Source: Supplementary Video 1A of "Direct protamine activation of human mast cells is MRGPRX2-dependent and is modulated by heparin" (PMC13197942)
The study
The authors test whether protamine, a polybasic drug given in cardiac surgery to reverse heparin, acts directly on mast cells, whether the receptor MRGPRX2 is involved, and whether heparin changes the response. Most assays use a human mast cell line (LAD2); this movie uses primary rat cells.

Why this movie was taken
It is the protamine-alone condition (15 µg/mL), to be compared with companion movies in which heparin is also present. The cells are live mast cells washed from the peritoneum of male Sprague-Dawley rats and purified on a Percoll gradient (>95% purity), in buffered saline in an 8-well chamber slide. Single grey-scale panel from a Leica SP5 confocal microscope; no dye or fluorescent marker is mentioned for these cells. Images were taken every 2 s for up to 60 s after the stimulus was added; the printed clock runs from 0 to 50 sec. Scale bar 20 µm. The paper does not identify the angular objects among the round cells.

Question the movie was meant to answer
Does the appearance of the mast cells change after protamine is added and, if so, how, when and in which cells?

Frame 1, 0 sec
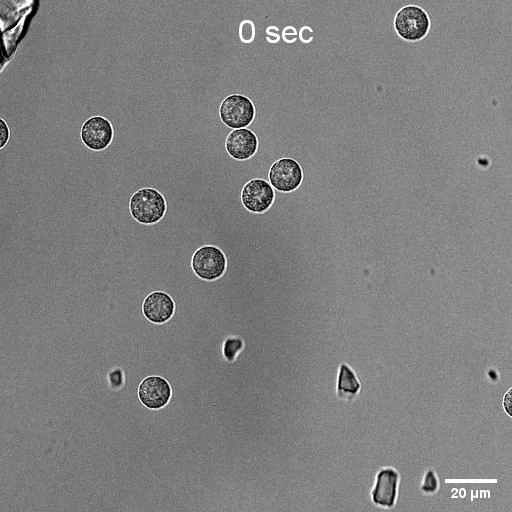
These are resting rat peritoneal mast cells, connective-tissue-type cells built around stored secretion. Each is packed with granules in which histamine and proteases are held on the acidic, heparin-bearing proteoglycan serglycin (PMC5487770). From other work, polybasic compounds such as compound 48/80 can trigger these cells within seconds without IgE. They act through Mas-related receptors (MRGPRX2 in humans, related Mrgpr receptors in rodents; in mouse peritoneal mast cells 48/80 acts on Mrgprb2 and raises calcium, PMC7156601), which drives granules to fuse with the plasma membrane and with each other. The opened matrix then swaps its histamine for sodium and swells. Protamine is a similarly arginine-rich polycation, so the experiment asks whether it alone can set off this response.

At clock 0 the cells look intact and unstimulated. All ten whole cells are round, about 11–13 µm across, with a smooth, sharp margin and no granules bulging from it or lying outside. Fine, dense speckling, produced by refraction since no dye is mentioned, fits a cytoplasm full of unreleased granules; the paler centre in several cells is probably the nucleus, where fewer granules lie. Two pairs touch without visible deformation. The angular bodies lack this granular texture and are unidentified, so I would not count them as responding cells.

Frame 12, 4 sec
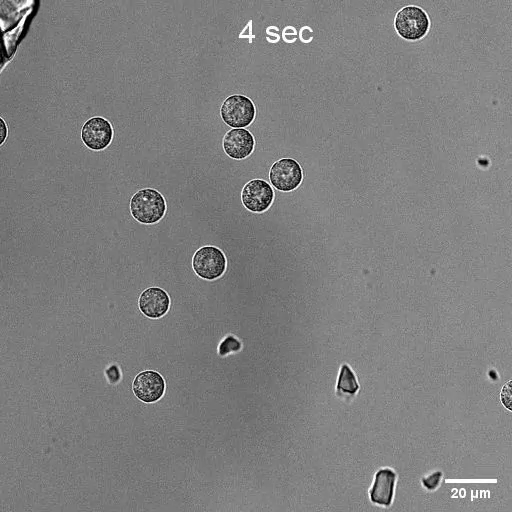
The mast cells still hold their granules: 4 s into the clock, all ten whole cells keep a smooth, round margin, unchanged diameter and dense speckling, with no granule matrix bulging out or lying outside. Any protamine signalling under way, such as receptor binding, G-protein activation and calcium release, would be invisible without a dye. The quiet may therefore be a true lag before granule fusion, or protamine may not yet have reached the cells at full strength.

What does change is position. The two lowest whole cells drift about 2.5–3 µm, and nearby angular bodies move the same way, some of them turning. This shared movement points to fluid flow, probably from adding the drug, carrying loosely settled cells, rather than to crawling. Most other cells barely move, so they are probably better attached. In the upper touching pair, the lower cell slips about 1 µm around its neighbour without deforming, which suggests weak contact.

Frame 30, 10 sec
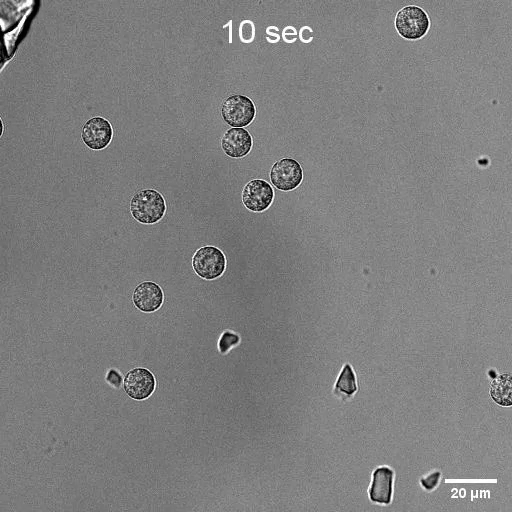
The mast cells are still retaining their secretion at 10 s: all ten whole cells stay round and none has pushed out swollen granule matrix. The first change inside a cell appears in the isolated cell near the centre of the group, whose fine speckling turns coarser between 8 and 10 s while its margin stays smooth. No other whole cell coarsens, so a general focus shift is an unlikely cause. This could be granules beginning to fuse or swell beneath the membrane, but with nothing yet outside I would not call it degranulation. The continued lag is compatible with receptor, G-protein and calcium steps preceding fusion, though none of these is visible here.

The bright rim of most cells has also weakened gradually since the start, while a fixed angular body keeps its contrast. A slight change in cell refractive index or in how the cells sit on the glass could explain this, and it is not evidence of release.

The two lowest whole cells drift a further 3–4 µm, and the lowest comes up against a small angular body without deforming. That body moves slightly in a different direction, so the flow I proposed earlier is probably uneven, or acts differently on objects at different heights or with different attachment.

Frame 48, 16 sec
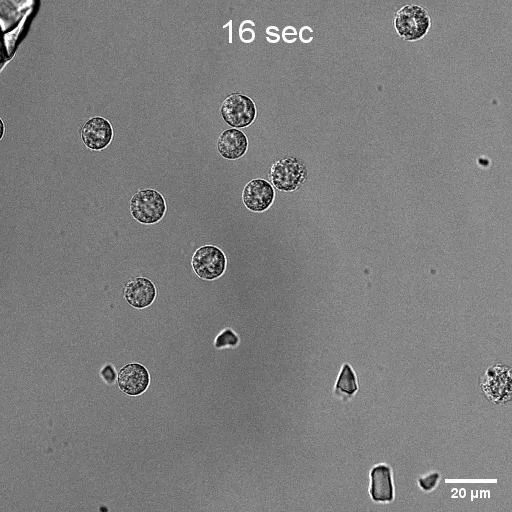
Mast cells are now starting to degranulate, abruptly and one cell at a time. Between 14 and 16 s, the right-hand cell of the middle touching pair loses its sharp margin: coarse, granule-sized bumps cover its surface and it widens by roughly 1 µm. The cell cut by the right border turns similarly ragged. This fits granules fusing with the plasma membrane and with one another, their exposed matrices swelling as ions exchange; fusion itself is not resolved. The upper-right cell coarsens in the same 2 s and its edge roughens.

Other cells change inside before their surface gives way. The central cell has been coarse since 10–12 s, the upper pair's top cell turns coarse with large dark bodies at 14–16 s, the upper of the two drifting cells coarsens mildly from 14 s, and the far-left cell at 16 s. All four keep a continuous margin. Granules probably rearrange, fuse or swell internally first, though the contrast cannot say which.

The middle pair's left cell stays smooth-edged beside its responding partner, and the upper pair's lower cell stays fine-grained beside its coarsened one, so contact has not made them respond together. Differences in receptor number, calcium threshold or drug arrival could explain the stagger. The two lowest whole cells drift another 3 µm or so, and the lowest stays fine-grained, so movement alone does not provoke release.

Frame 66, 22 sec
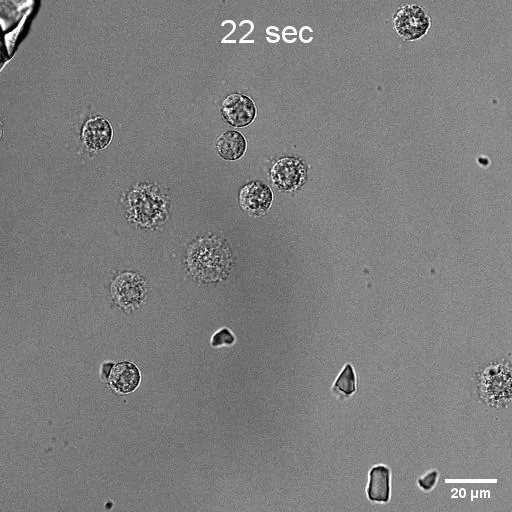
Degranulation is now spreading through the mast cells, each going from sharp-edged to ragged within about 2–4 s. The central cell erupts by 18 s, and its two left-hand neighbours follow by 20 s, the lower one after pushing out on one side at 18 s. By 22 s the central and upper of these have widened from about 13 to 18 µm, ringed by granule-sized particles. The central cell's earlier coarsening now looks like a genuine prelude.

The central cell first shows large dark bodies, then pales by 22 s. Compound fusion probably opens deep granules to the medium, where their matrices hydrate and lose refractive contrast. Lysis by the polycation could also lower contrast, and membrane integrity is untested.

The lowest cell joins in: it turns abruptly coarse at 18 s and by 20–22 s has small bumps along one stretch of its margin, near the angular body it touches. The far-left cell and the middle pair's left partner also bulge along only part of their margins, suggesting that release begins locally. These bulges face roughly the same way, toward the side to which loose cells drift, so flow or the direction of drug arrival may bias where matrices appear. The upper pair's top cell is coarse with a smooth outline, and only its lower partner is still fine-grained, so thresholds or drug arrival probably still differ.

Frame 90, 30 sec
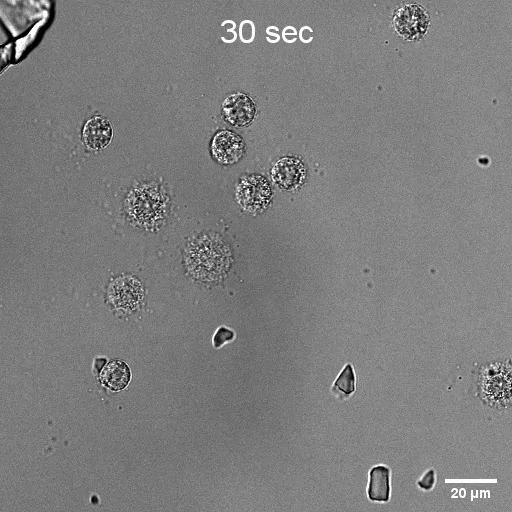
Degranulation now reaches the last unchanged whole cell, the lower one of the upper pair, while cells that responded earlier shed granule matrix into the medium. This cell, fine-grained at 22 s, coarsens at 24–26 s and widens from about 11.5 to 14 µm by 30 s, its margin still fairly continuous. This probably reflects granules fusing and hydrating beneath or at its surface. It also begins to move away from its partner as it changes. The middle pair's left partner goes from local bulging to a coarse, ragged surface by 24–26 s.

The lowest cell continues a slow, local response: granule-sized bumps persist along one stretch of its margin and a few particles appear just outside it, probably its own matrices, while the opposite margin stays sharp. It still drifts together with its angular body although most other loose objects have stopped.

The far-left cell leaves particles up to about 15 µm beyond its edge, mostly on one side, yet keeps its oval outline and dark granular interior. That favours local, partial exocytosis over wholesale lysis in this cell, though membrane integrity remains untested. Particles also lie away from the upper-right and border cells. These are probably expelled matrices drifting in the flow; their heparin could bind some protamine locally.

The central cell stays broad and pale, so its large change is slowing.

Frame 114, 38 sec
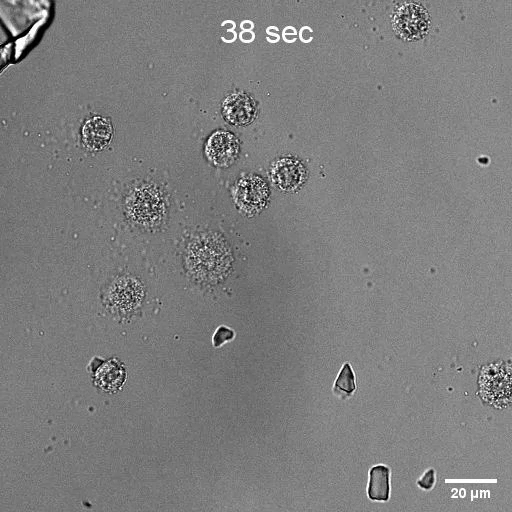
Surface disruption now spreads around cells that began locally or only inside, so all ten whole mast cells are coarse and uneven-edged in protamine alone. The lowest cell, coarse since 18 s and bumpy on one side since about 20–22 s, loses its remaining sharp margin from 34 s and carries granule-sized bumps around most of its edge by 38 s. The upper pair's top cell, coarse since 14–16 s, also becomes bumpy at its edge. In these cells local or internal change took more than 10 s to become general at the surface, whereas the central cell's whole surface broke up at once. Slower recruitment of granules to the membrane, or weaker stimulation, could explain the difference.

The lowest cell stops drifting by about 36 s. The upper pair's members part further as the lower one shifts about 2 µm; neither spreads like the central cell. How far a cell goes therefore varies as well as when it starts.

Early responders have nearly stopped widening, while particles spread through the medium, some now more than 20 µm beyond the far-left cell's outer edge. This probably reflects expelled matrices being carried away after the main fusion burst. The cell bodies persist, which argues against complete disintegration but cannot exclude a leaky membrane.

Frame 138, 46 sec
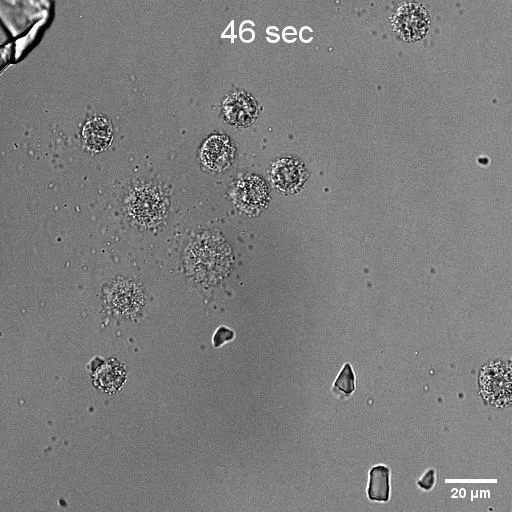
The mast cells have moved from a burst of degranulation into a slower phase, in which late-spreading responses continue and early ones mainly shed material. The central cell and its two left-hand neighbours keep nearly the same width from 38 to 46 s, still ringed by loose particles, and the number of particles in the medium keeps rising slowly. Their readily fusing granules have probably been exposed and their matrices largely hydrated, although histamine exchange could continue unseen.

The lowest cell, whose response began on one side, becomes more evenly granular and bumpy around its edge. The upper pair also grows rougher but stays compact, with dark bodies still inside the top cell. These may be fused granule compartments, or granules not yet released. So responses still differ in extent after all cells have begun.

The pair's lower cell shifts another 2–3 µm from its partner, while the cells and angular bodies that drifted earlier now hold position. A general flow is therefore an unlikely cause on its own. Loosened contact, or matrix swelling and leaving the facing surfaces, could explain the parting; active crawling seems less likely. Cell bodies persist, but membrane integrity and recovery remain untested.

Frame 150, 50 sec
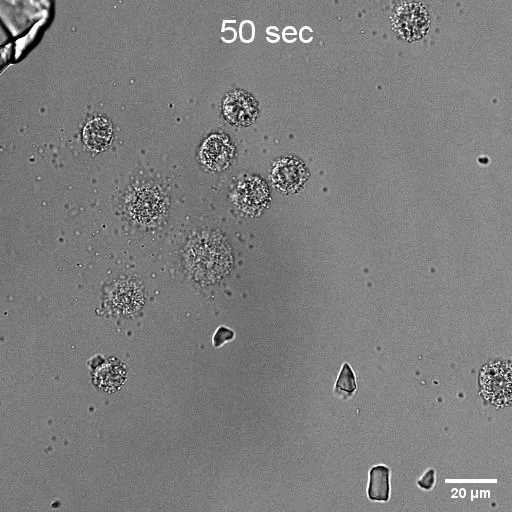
The mast cells have settled into a late plateau, with little further change in 4 s. All ten whole cells keep nearly the same width and texture, and the upper pair's gap stops growing. The lowest cell stays where it came to rest about 14 s ago, still bumpy and touching its angular body. Particles in the medium keep shifting position, while the central cell and its upper left-hand neighbour keep their granule-sized halos. Some expelled matrices therefore probably remain loosely held at the surface, where heparin-bearing serglycin could still be exchanging histamine.

The movie's answer is yes: with protamine alone, every whole cell changed. Internal coarsening or surface bulging first appeared between about 10 and 24 s depending on the cell, and some margins broke down fully only by 34–38 s. The final states range from the broad, pale central cell to the compact, dark-bodied top cell of the upper pair. This speed and appearance fit rapid degranulation, but do not identify the receptor, measure mediator release, or rule out membrane damage. A vehicle control is needed, and the heparin movies for comparison.

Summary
Rat peritoneal mast cells store histamine and proteases in granules on heparin-bearing serglycin (PMC5487770). From other work, polycations can trigger them through Mas-related receptors, G proteins and calcium, so that granules fuse and their matrices swell and exchange histamine. Here, all ten whole cells stayed round and smooth-edged through 10 s, although the central cell's texture coarsened from 10–12 s and the upper pair's top cell followed at 14–16 s. Clear surface bulging began at 14–16 s in the right-hand cell of the middle pair and in the cell cut by the border. The lowest cell coarsened at 18 s and bulged on one side by 20–22 s. By 22 s the central cell and its upper left neighbour had widened from about 13 to 18 µm with granule-sized halos, while the far-left cell bulged locally. The upper pair's lower cell was the last to change, at 24–26 s, and the lowest cell became bumpy around most of its edge only at 34–38 s. From 38 to 50 s widths nearly levelled off, while shed particles, probably expelled matrices, collected in the medium. The cell bodies persisted, but whether their membranes stayed intact is unknown.

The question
Yes, the movie clearly shows a change in appearance. Every whole mast cell passed from smooth and finely speckled to coarse and bumpy or ragged. First visible changes ran from about 10 to 24 s, cell by cell; clear surface bulging began at 16 s and became general in the slowest cells by 34–38 s. The angular bodies showed no comparable change. The 0, 10, 22, 38 and 50 s frames show the sequence; frames at 10–16 and 24–26 s mark the first and last onsets. In the companion movies, with heparin at 1:1, three of about fifteen whole cells became clearly ragged by 50 s, while several others only coarsened; at 1:2 no round cell changed by 34 s, where that movie ends. Handling and flow alone are therefore unlikely to explain the response here. The movie only partly answers what the change means. Its speed and granule-sized particles fit degranulation, but it measures neither mediator release nor membrane integrity, does not identify a receptor, and has no vehicle control. Nor need other mast cells respond alike: human cultured mast cells released no significant β-hexosaminidase to protamine in another study (PMC9257347).

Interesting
1. First changes spread over about 14 s, and touching cells did not fire together. This suggests cell-specific thresholds rather than contact-driven spread, though uneven drug arrival could also explain it. The stagger is certain, the cause is not. Calcium imaging with a fluorescent tracer mixed into the protamine could separate the two.

2. In several cells coarsening came before the edge gave way, by roughly 6–8 s in the central cell and more than 10 s in the upper pair's top cell. Granule-to-granule fusion before opening to the outside would fit, as would swelling of closed granules. The order is clear, the mechanism is a guess. An extracellular fluid-phase dye would show when each compartment opens.

3. The far-left cell shed particles mainly to one side yet stayed compact, while the central cell became broad and pale. This could mean local, partial exocytosis versus extensive compound fusion. I am confident of the difference and only moderately so of the mechanism; several cells bulged first on about the same side, so flow may bias where matrices lie. A membrane-impermeant DNA dye would test for lysis.

4. Some particles stayed around cells while others drifted more than 20 µm. Retained matrices might bind protamine and blunt further stimulation. The halo is clear, but this role is a guess. Labelled protamine with heparinase, and avidin staining of matrices, could test it.

